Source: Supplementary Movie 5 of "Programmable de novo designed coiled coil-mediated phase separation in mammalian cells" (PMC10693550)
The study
The authors build artificial proteins from short designed coiled-coil segments joined by flexible linkers, express them in cultured mammalian cells, and test how the number, order and strength of the segments affect the proteins' behaviour in living cells.

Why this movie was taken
It is part of the tests of chemical control. HEK293T cells were transfected with two five-segment chains, one carrying the yellow fluorescent protein mCitrine and an FKBP domain, the other carrying an FRB domain. Rapamycin makes FKBP and FRB bind, joining the two chains. The series was taken after adding 1 µM rapamycin. Single panel, confocal; yellow shows the mCitrine-tagged chain. Frames are 20 s apart; the printed clock runs from 00:20:00 to 01:14:00 (read as h:min:s). Whether clock zero is the moment of rapamycin addition is not stated. Scale bar 10 µm. Identification rests on file order and frame interval.

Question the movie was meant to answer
Does the distribution of the tagged protein within cells change after rapamycin and, if so, when and how?

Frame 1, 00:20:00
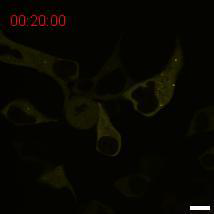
These HEK293T cells are making two designed proteins, each a chain of five coiled-coil segments on flexible linkers. Coiled-coil segments pair with matching partners, so a chain carrying several can bind several neighbours at once. With enough binding sites, such chains can build networks that separate from the cytosol as condensates or aggregates. Rapamycin, which crosses membranes, bridges FKBP on the mCitrine chain to FRB on the unlabelled chain, potentially turning two five-segment chains into one ten-segment unit. The experiment asks whether that is enough to change where the protein sits; only the mCitrine partner is visible.

At this first time point the tagged chain is still mostly dispersed, filling the cytoplasm and thin processes smoothly. It is largely kept out of the nuclei, which appear as dark ovals, or a lobed one in the brightest cell; the chain is probably too large to pass nuclear pores freely, or is exported. Expression differs between cells, as expected after transient transfection, so cells may respond differently. A few small puncta already stand out, mainly in that brightest cell, with fainter ones elsewhere. They could be early rapamycin-driven assemblies, clusters formed beforehand, or protein in vesicles; without a pre-drug frame, this one cannot decide.

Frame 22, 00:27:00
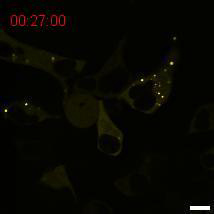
The mCitrine chain is now moving out of the cytosol into discrete assemblies, as expected if rapamycin-joined chains have enough binding sites to cross-link into networks. In the cell with the lobed nucleus, many tiny puncta appear beside the nucleus within the first minute or two; spots there and in the outer process then brighten and new ones appear along the nuclear rim. The small cell at the left goes from a faint cluster to two bright spots. As puncta grow, the dispersed cytoplasmic signal falls by about a third in the lobed-nucleus cell and a quarter in the small left cell, suggesting recruitment of dissolved protein. Bleaching or focus drift alone fits poorly, since the round cell stays uniform and loses less than a tenth.

This growth makes inert vesicles a less likely reading of the early spots. The elongated cell responds too, with its first distinct puncta at about 00:23:00 and only a few by the end. The teardrop cell has a faint one, so the response is uneven, probably because the dose or ratio of the two chains differs. Small spots could be merging or exchanging protein, but no fusion is clearly resolved.

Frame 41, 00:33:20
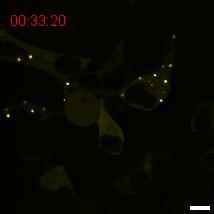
The assemblies are now coarsening: beside the nucleus of the lobed-nucleus cell, the swarm of tiny puncta thins while fewer, larger ones persist and brighten. Close neighbours on the nuclear rim give way to a single bright spot, as fusion would produce. Small assemblies could also be losing protein to larger ones, or leaving the focal plane. Several spots in this cell dim together in the last minute while one appears at the opposite end of the nucleus, so a focus or cell-shape shift is more likely than dissolution.

The elongated cell's few early puncta have grown bright in its body, and new ones appear in the strand beside the round cell. The small left cell gains spots while its dispersed signal falls to about three fifths of its starting level, which supports recruitment from the dissolved pool. The teardrop cell's faint spots come and go without growing, so its earlier spot was not a lasting response. It and the round cell hold at least as much mCitrine chain as the responding elongated and small left cells, so a shortage of the tagged chain is not the obvious reason; the unseen FRB partner could be scarce in them.

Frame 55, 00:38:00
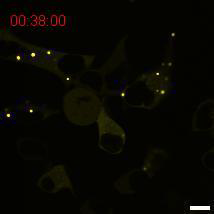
Fusion now looks like a real route to coarsening. In the lobed-nucleus cell, two or three puncta beside the nucleus draw together by 00:35:40, and by 00:36:20 one larger, brighter spot with a faint neighbour sits there. It persists afterwards, as expected if cross-linked assemblies stay sticky or fluid enough to join on contact. Sticking side by side below the resolution limit would look similar, so this does not prove they are liquid.

Spots that had dimmed in this cell brighten again by 00:35:00, supporting the earlier focus-shift reading. The abrupt dimming at 00:38:00 is probably another: spots at its nuclear pole and process tip brighten simultaneously, a faint spot in the elongated cell turns bright, and a nucleus appears in the lower-left cell. Lower spot counts here are therefore not evidence of dissolution.

The elongated cell keeps its large puncta. The teardrop cell shows only weak specks, and the round cell remains diffuse, so responses still differ between cells.

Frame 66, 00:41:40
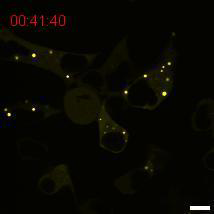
The teardrop cell has now begun to assemble its mCitrine chain, so it was late, not unresponsive. Fine specks appear in its cytoplasm between 00:38:40 and 00:39:20. By 00:41:40 several are scattered there, with a brighter one at the nuclear edge, much like the early stage of the lobed-nucleus cell. Its dispersed signal was at least as strong as that cell's at the first time point, so too little tagged chain does not explain the lag. Because rapamycin enters cells and binds quickly, a low or unfavourably matched level of the FRB partner is more likely, so that linked complexes build up slowly and new clusters rarely nucleate. Its cytosol still holds plenty of dissolved chain.

The small lower-right cell, a dim blur until now, also shows a first punctum: faint at 00:38:20, bright by 00:40:00, with a second beside it by 00:41:00. It could be assembling late or coming into focus.

In the lobed-nucleus cell, a small punctum beside a larger one disappears within about a minute, and the larger then grows and brightens, consistent with fusion plus continued recruitment. The rim spot brightening late, while the process-tip spot and two in the elongated cell fade, more likely reflects movement through focus. The round and lower-left cells remain diffuse.

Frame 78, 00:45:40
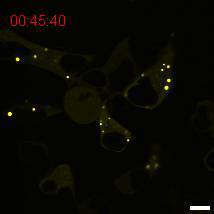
Two assemblies appear to fuse in the small left cell while the teardrop cell catches up. The left cell's adjacent spots, still paired at 00:45:00, become one larger, brighter spot by 00:45:20, which stays single at 00:45:40: one of the clearer mergers so far. The teardrop cell gains more puncta through 00:43:40 and its dispersed signal falls by about a fifth, as expected if dissolved chain is being recruited. Two close neighbours along its edge look single by 00:45:20, too briefly to tell fusion from overlap in depth.

In the small lower-right cell, the two puncta blur after 00:43:00 and three soft assemblies are visible by 00:45:00, so it holds more than one focal plane showed.

In the lobed-nucleus cell, the two largest assemblies roughly halve their separation without touching, probably carried by cytoplasmic motion or cell-shape change. Three smaller ones nearby stay distinct throughout, so proximity alone does not guarantee fusion. Its upper rim spot dims by 00:42:20 and the one at the nuclear pole between 00:43:40 and 00:44:20. Focus shift is likelier than dissolution, since other assemblies here brighten. The round and lower-left cells remain diffuse.

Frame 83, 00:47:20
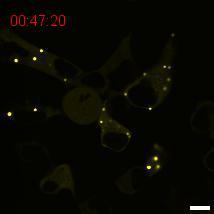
The assemblies are mostly persisting, while cells and focal plane shift relative to each other. In the lobed-nucleus cell, the two large assemblies fade together, mainly after 00:46:40, as spots on the nuclear rim and at its pole brighten. Meanwhile three blurred assemblies in the small cell at the lower right sharpen, and the elongated cell's nuclear outline changes. Dissolution would not explain these opposite, simultaneous changes.

The teardrop cell shows why a single bright spot is weak evidence of fusion: its edge spot appears as two weaker ones at 00:46:20, then as one again by 00:46:40. Near its nucleus, two puncta draw together and look single at 00:47:00, but are distinguishable again at 00:47:20. They may touch without coalescing, or overlap at different depths. In the lobed-nucleus cell, two small neighbours become one without a bright product, so fusion there is equally uncertain. The small left cell's merged spot does stay single. The round and lower-left cells remain diffuse.

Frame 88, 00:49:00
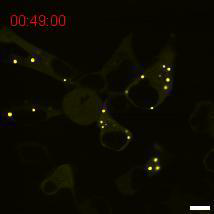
The large assemblies in the lobed-nucleus cell persist: the pair that had faded brightens together by 00:48:20 at nearly the same positions. This confirms that they had drifted out of focus, not dissolved, so the assemblies look stable over minutes. The upper rim spot dims and then returns too.

In the teardrop cell, a punctum near the left-edge spot brightens from faint at 00:48:40 to bright at 00:49:00, with a tiny speck nearby. A punctum occupied almost the same place until about 00:46:20 and then dimmed, so this is more likely an old assembly returning to focus than new nucleation. The nuclear-edge pair looks single at 00:48:00 and 00:48:40, yet a fainter neighbour is visible at 00:48:20 and 00:49:00, so fusion remains unproven.

In the elongated cell, one of its three large assemblies dims sharply between 00:48:40 and 00:49:00, leaving a faint blur about 5 µm from its nearest partner. Lingering blur at that distance means loss from focus rather than fusion, especially as the spot in the strand brightens simultaneously. The round and lower-left cells remain diffuse.

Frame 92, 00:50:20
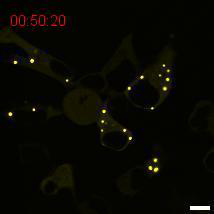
The teardrop cell's assemblies are staying distinct, which counts against rapid fusion. Its two nuclear-edge puncta flicker in turn, then by 00:50:20 are both bright and farther apart, from about 3 to nearly 5 µm. The left-edge pair also separates: one punctum shifts along the nuclear rim by 00:49:20, while the other dims and then recovers. If these are the same puncta throughout, close approach is not enough to make them coalesce. Cytoplasmic motion probably carries them, and changes in depth probably explain most of the flicker. A faint speck on the opposite nuclear rim, glimpsed earlier, shows again from 00:49:40, fitting movement through focus better than new nucleation.

In the small lower-right cell, two of three large assemblies draw closer, and one looks larger and elongated. Contact with a hidden neighbour is possible, but so is motion or tilt, and all three remain separate. The lobed-nucleus cell keeps its assemblies; its left-rim spot brightens abruptly at 00:50:20 as it shifts position, more like a focus change than growth. The round and lower-left cells remain diffuse.

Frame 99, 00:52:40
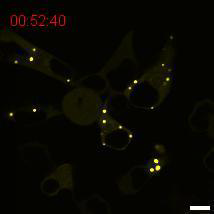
The mCitrine chain stays gathered in long-lived assemblies that move through the cytoplasm without obviously merging. In the lobed-nucleus cell, two puncta on the nuclear rim close steadily from about 8.5 to 4 µm yet remain separate. Their path along the rim suggests they are carried in the thin cytoplasm beside the nucleus, perhaps by cytoskeletal motion or cell-shape change. The three large assemblies in the small lower-right cell shift around one another and two nearly touch by 00:52:00, but three are still distinct at the end. This again argues against rapid coalescence.

In the teardrop cell, one nuclear-edge punctum fades by 00:51:20 and reappears at 00:52:40, so it probably left focus rather than dissolved. The faint speck on the opposite rim persists and brightens, fitting growth or better focus. Depth changes also explain the lobed-nucleus cell's lower large assembly fading as its process-tip spot brightens, and a blurred spot sharpening in the elongated cell. The round and lower-left cells remain diffuse.

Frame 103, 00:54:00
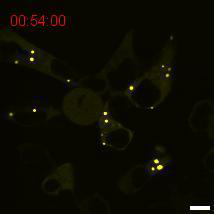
Two assemblies in the lobed-nucleus cell now appear to fuse, making this one of the stronger merger candidates so far. The two rim puncta continue the approach seen before, from about 4 to 2.5 µm by 00:53:40. By 00:54:00 one larger, brighter spot sits close to where the fainter one was, with no second spot nearby. Sticky coiled-coil networks could join on contact, so my suggestion that these assemblies resist rapid coalescence may have been too strong: this pair had not yet touched. Overlap in depth, or sticking without mixing, could look the same until the spot is seen to stay single.

Pairs in the elongated and teardrop cells also draw closer but stay separate. The teardrop cell's two puncta on the far nuclear rim fade, the first by 00:53:00, while its opposite-rim spot brightens, which fits movement through focus better than dissolution. The lower-right trio remains distinct; the round and lower-left cells stay diffuse.

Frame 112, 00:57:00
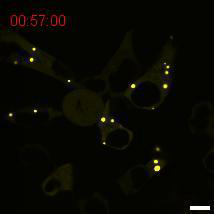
The assemblies now look able to coalesce once they touch, which corrects my earlier inference that near-misses counted against rapid fusion. In the teardrop cell, the two bright puncta above the nucleus close from nearly 4 to about 2 µm by 00:55:20. By 00:55:40 one larger, brighter, round spot replaces them, and it stays single through 00:57:00. In the small lower-right cell, the smallest of the trio sits beside its largest neighbour until 00:56:20 and is gone 20 s later. The neighbour then bulges toward its place, covers about a fifth more area and rounds up by 00:57:00, as expected if the chains rearrange after joining and surface tension rounds the product, though the shape is barely resolved. A further assembly beyond the trio sharpens at 00:56:00 and blurs again by 00:57:00, probably passing through focus.

The lobed-nucleus cell's candidate merger on the left rim also stays single while dimming and recovering, which strengthens it. A large spot on the opposite rim brightens from 00:55:40, probably an assembly returning to focus. The elongated cell's pair instead drifts apart to about 5 µm, so cytoplasmic motion probably limits how often assemblies meet. The round and lower-left cells remain diffuse.

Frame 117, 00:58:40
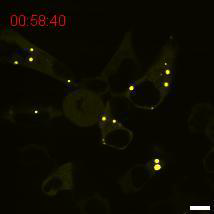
Two more assemblies in the lobed-nucleus cell now appear to fuse. The puncta between its nucleus and its process stay about 3 µm apart through 00:58:20, the weaker one having dimmed and recovered; 20 s later one larger, brighter spot lies between their former positions. That intermediate position favours a merger over one partner leaving focus, and the speed suggests that cytoplasmic motion controls when assemblies meet while joining itself is quick. It still needs to stay single.

The teardrop cell's merged assembly dims by 00:57:40 and recovers as one spot, which strengthens the earlier fusion claim. A second tiny punctum appears on its nuclear rim at 00:58:20 and persists, through new nucleation or arrival from another depth. The lower-right cell's two large assemblies nearly touch but remain separate. A blurred spot beyond them fades, as does one in the small left cell, while one in the elongated cell brightens, so depth changes are likelier than dissolution. The round and lower-left cells remain diffuse.

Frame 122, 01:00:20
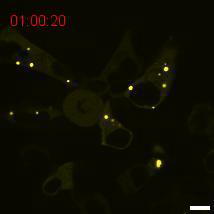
The small lower-right cell now gives the clearest view of assemblies of the mCitrine chain joining. Its two large assemblies, about 3.2 and 2.4 µm across, sit almost touching through 00:59:40, share a neck by 01:00:00, and form one compact, elongated body about 4 µm long at 01:00:20. Neck formation and shortening within tens of seconds fit a condensate fluid enough for surface tension to reshape it. The product covers about a third less area than the pair did; merging two spheres without losing volume would account for roughly half of that, so it has probably also partly left focus. Overlap in depth remains possible until it rounds up and stays single.

The lobed-nucleus cell's candidate merger stays single, which supports it, although a nearby speck brightens and could be a displaced partner. In the teardrop cell, the near-nucleus assembly dims and recovers, while its neighbour and the rim specks weaken. The small left cell's blurred spot returns, confirming that it had not dissolved. The elongated cell's close pair separates to about 8 µm. The round and lower-left cells remain diffuse.

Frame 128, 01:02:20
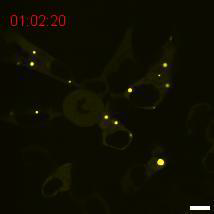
The joined assembly in the small lower-right cell now behaves like a viscous liquid droplet, largely answering my doubt about overlap in depth. The body is still elongated at 01:00:40 and shortens unevenly until 01:01:40. By 01:02:20 it is a single round spot about 3.5 µm across, close to the 3.6 µm expected if the two precursors pooled their volume, as coiled-coil contacts that break and re-form would allow while surface tension rounds the mixture over about two minutes. A tilting, unmixed pair is less likely, though mixing itself is not visible.

In the teardrop cell, two weak puncta above the nucleus draw in from about 4 to just over 3 µm. At 01:02:20 one bright spot lies between their former positions, but it carries a faint shoulder and a rim spot appears in that same frame. Close neighbours brought into focus fit this better than a completed fusion. The speck beside the lobed-nucleus cell's upper assembly disappears by 01:01:20, perhaps absorbed.

Opposite brightness changes in the small left cell's two spots fit depth changes, as does the dimming of the elongated cell's outermost assembly by 01:02:20, far from its partners. The round and lower-left cells remain diffuse.

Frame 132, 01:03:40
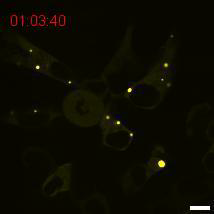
The mCitrine chain in the small lower-right cell remains in one round assembly about 3.5 µm across throughout, strengthening the case that its two large precursors truly coalesced. Once rounded, it changes shape little, as expected for a droplet whose surface tension has finished its work. Diffuse cytoplasm beside it becomes easier to see, probably as more of this cell enters the focal plane.

The elongated cell shows that transport can also work against fusion: its pair separates from about 6 to 9 µm, the larger assembly moving toward the nucleus while the smaller moves away. Their opposite movement rules out simple whole-cell drift; local cytoplasmic flow or cytoskeletal pushing probably carries them. Its third, outermost assembly stays faint and nearly still, probably out of focus.

In the teardrop cell, a faint neighbour sits about 2 µm from the middle assembly, clearest at 01:03:00, without joining it. The rim spot persists and brightens as the upper spot dims, fitting a depth change. The lobed-nucleus cell's fading rim spots and the small left cell's late dimming probably have the same cause. The round and lower-left cells remain diffuse.

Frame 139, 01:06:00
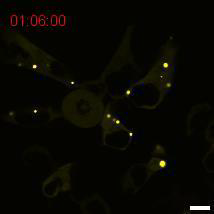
The assemblies persist with little net change while the dispersed signal holds roughly steady in the lobed-nucleus and teardrop cells, as expected once recruitment has run its course and further coarsening waits on chance encounters. The small lower-right cell's droplet stays single and round. Its apparent width falls from about 3.5 to 3 µm by 01:04:40 and stays near that. Its cytoplasm looks brighter too, but it was brightening before the droplet narrowed and a whole rounded cell profile has come into view, so a shifted focal plane that cuts the droplet off-centre is more likely than dissolution.

In the teardrop cell, the faint punctum beside the middle assembly keeps flickering and is distinct at 01:06:00. If it is the same neighbour throughout, it has stayed about 2 µm away for minutes without joining, perhaps at another depth.

In the elongated cell, the separating pair reaches about 11 µm before the smaller assembly vanishes by 01:05:20. Fusion is excluded at that distance, and loss from focus is likeliest. The lobed-nucleus cell's small speck disappears and returns, also fitting depth changes. The round and lower-left cells remain diffuse.

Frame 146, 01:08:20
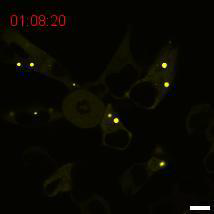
The teardrop cell probably has fused two assemblies of the mCitrine chain above its nucleus. The faint neighbour still sits against the middle assembly at 01:06:20. By 01:06:40 a single, larger, brighter spot has replaced them, its width up from about 1.8 to 2.4 µm, and it stays single through 01:08:20. Joining within about 20 s, after minutes side by side, suggests that true contact, perhaps from different depths, was the slow step. The gain is more than so faint a neighbour seems to hold, so the partner was probably mostly out of focus or the product is better focused. The upper assembly closes to about 4 µm but remains separate.

Other cells mainly show movement through focus. In the lobed-nucleus cell, the lower large assembly brightens sharply from 01:07:40 as the left-rim spot fades; the teardrop cell's rim spot and the lower-right droplet dim over the same period. In the elongated cell, an assembly brightens about 6.5 µm from the largest one. It sits where the third, outermost assembly had faded around 01:02:20, so that one has returned to focus; the one that vanished at 01:05:20 lay elsewhere and is still missing. The round and lower-left cells remain diffuse.

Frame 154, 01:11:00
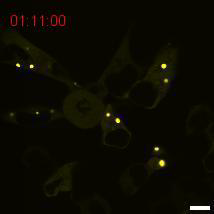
The mCitrine chain is held in long-lived assemblies, with movement rather than new fusion dominating this interval. In the small lower-right cell, the droplet that had dimmed is large and bright again by 01:09:20, so it had slipped partly out of focus rather than dissolved. Its cytoplasm, about as bright as the diffuse round cell's, hardly changes meanwhile, which also argues against exchange with the dissolved pool. The blurred assembly beyond it, which faded many minutes ago, sharpens into a bright spot by 01:10:40. Return to focus is likelier than growth so quick. It looks slightly stretched at 01:11:00, perhaps a hidden neighbour or motion during the scan.

The teardrop cell's merged assembly stays single, strengthening the fusion claim, while its upper neighbour separates from about 4 to 5.5 µm. In the lobed-nucleus cell, the two large assemblies instead close from about 9.5 to 7.5 µm, the lower one dimming late, probably through depth. Such opposite movements fit local cytoplasmic transport setting how often assemblies meet. The elongated cell's pair keeps its spacing, and a faint spot returns from 01:09:40 near where its smaller assembly vanished, supporting loss from focus there too. The round and lower-left cells remain diffuse.

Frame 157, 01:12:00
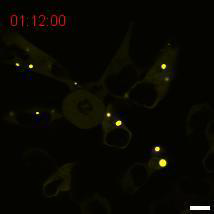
The assemblies stay intact and keep behaving as mobile, rounding bodies, with no clear new merger. In the small lower-right cell, the assembly beyond the droplet, stretched at 01:11:00, is round by 01:11:20 and stays so. Surface tension could have rounded it after a fusion, but distortion during the scan would look the same. The droplet itself widens from about 3 to nearly 4 µm within a minute while the dispersed signal beside it does not fall, so it has probably come better into focus rather than grown.

In the teardrop cell, the merged assembly moves more than 1 µm to the nuclear rim between 01:11:40 and 01:12:00. It now looks larger, oblong and uneven, perhaps because it has met a hidden neighbour, is pressed against the nucleus or moved during scanning. Rounding would favour fusion.

The lobed-nucleus cell's two large assemblies edge closer, to about 6.5 µm, while the lower one flickers, probably with depth. The round and lower-left cells remain diffuse.

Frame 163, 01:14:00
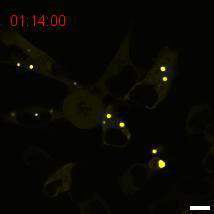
By the end, the mCitrine chain sits in a few large assemblies per responding cell that can still change shape. The teardrop cell's oblong assembly becomes smaller and round by 01:13:20 as it shifts along the nuclear rim, and its upper neighbour moves away to nearly 8 µm. That fits liquid-like relaxation, though tilt or a partner leaving focus remains possible. A small punctum also brightens at this cell's left edge by 01:14:00, newly formed or back in focus.

The small lower-right cell's droplet does the reverse: it looks longer from 01:12:40 and lumpy by 01:14:00. A hidden assembly may have touched it, or the crowded cytoplasm may be deforming it, so my description of its shape as settled was too final. The assembly beyond it stretches again around 01:13:20 and 01:13:40, so its shape is not settled either.

The lobed-nucleus cell's large pair closes to about 4 µm, then sits 5 µm apart, still unfused; the lower one's fading and return fit depth changes. The round and lower-left cells never visibly assemble. Overall, dispersed chain was recruited into puncta that coarsened, at cell-specific times; without an untreated control, this movie alone cannot prove that rapamycin caused it.

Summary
HEK293T cells make two five-segment coiled-coil chains that rapamycin can join through FKBP and FRB. Joining probably gives each unit enough binding sites to cross-link into condensates. At 00:20:00 the mCitrine chain is mostly dispersed in the cytoplasm and excluded from most nuclei, with a few puncta. From about 00:21, puncta multiply beside the nucleus of the lobed-nucleus cell, and its dispersed signal falls by about a third within six minutes, then levels off. The elongated cell forms puncta from about 00:23, the small lower-right cell shows them from about 00:38, and the teardrop cell from about 00:39.

Assemblies then coarsen, with likely fusions in the small left cell (00:45:20), lobed-nucleus cell (00:54:00, 00:58:40) and teardrop cell (00:55:40, 01:06:40). Most clearly, two assemblies in the small lower-right cell form a neck at 01:00:00 and become one round body by 01:02:20, about as wide as their pooled volume predicts. Assemblies drift, and many apparent losses are focus changes. At 01:14:00 responding cells hold a few larger assemblies, while the round and lower-left cells remain diffuse.

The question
Yes: the distribution changes within minutes of the first frame. Tagged protein goes from mostly dispersed (00:20:00) to many puncta (00:27:00, 00:45:40), then to fewer, larger assemblies (01:03:40, 01:14:00). It changes by recruitment from the cytosol, followed by apparent fusion, best seen from 01:00:00 to 01:02:20. Onset differs between cells, and some never respond.

The movie answers when and how only partly. Some puncta precede the first frame, clock zero is undefined, and single-plane imaging makes counts and some mergers uncertain. The paper's other rapamycin movie, of a different protein pair, also goes from dispersed to punctate within minutes in most cells, but it too is drug-treated. Attributing the change to rapamycin needs pre-drug, vehicle and FRB-lacking controls.

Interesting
The round cell may be mitotic. It has no clear nuclear void; its dark centre is bar-like around 00:29 to 00:42 and a ring by about 01:06, as a chromosome plate turning from edge-on to face-on would look, though no division follows. It never assembles. Mitotic entry dissolves some natural condensates (PMC8097338), but missing FRB chain or cell stress is equally possible. Moderate confidence in mitosis, low in it as the cause. Test with a DNA dye, an FRB-chain tag and synchronised cells.

Assembly is staggered: the teardrop cell lags the lobed-nucleus cell by nearly 20 minutes despite starting with at least as much dispersed mCitrine chain. Its signal then falls to about the level where the lobed-nucleus cell's had stopped, as a saturation concentration would give. The non-responding cells start near that level, but the small left cell assembles below it, so the FRB chain or its ratio must matter too. The lag is fairly certain, the cause is not. Test by tagging both chains and relating lag to their levels.

The lower-right droplet rounds over about two minutes. In the paper's movie of a single ten-segment chain, two droplets of similar size merge and round in about 20 s, so the two-part assembly may be several times more viscous, judged from one event each. It is lumpy again at 01:14:00, through a hidden partner, cytoplasmic deformation or hardening. Moderate confidence in slow relaxation, low in hardening. Test with fast z-stacks and FRAP at different ages.

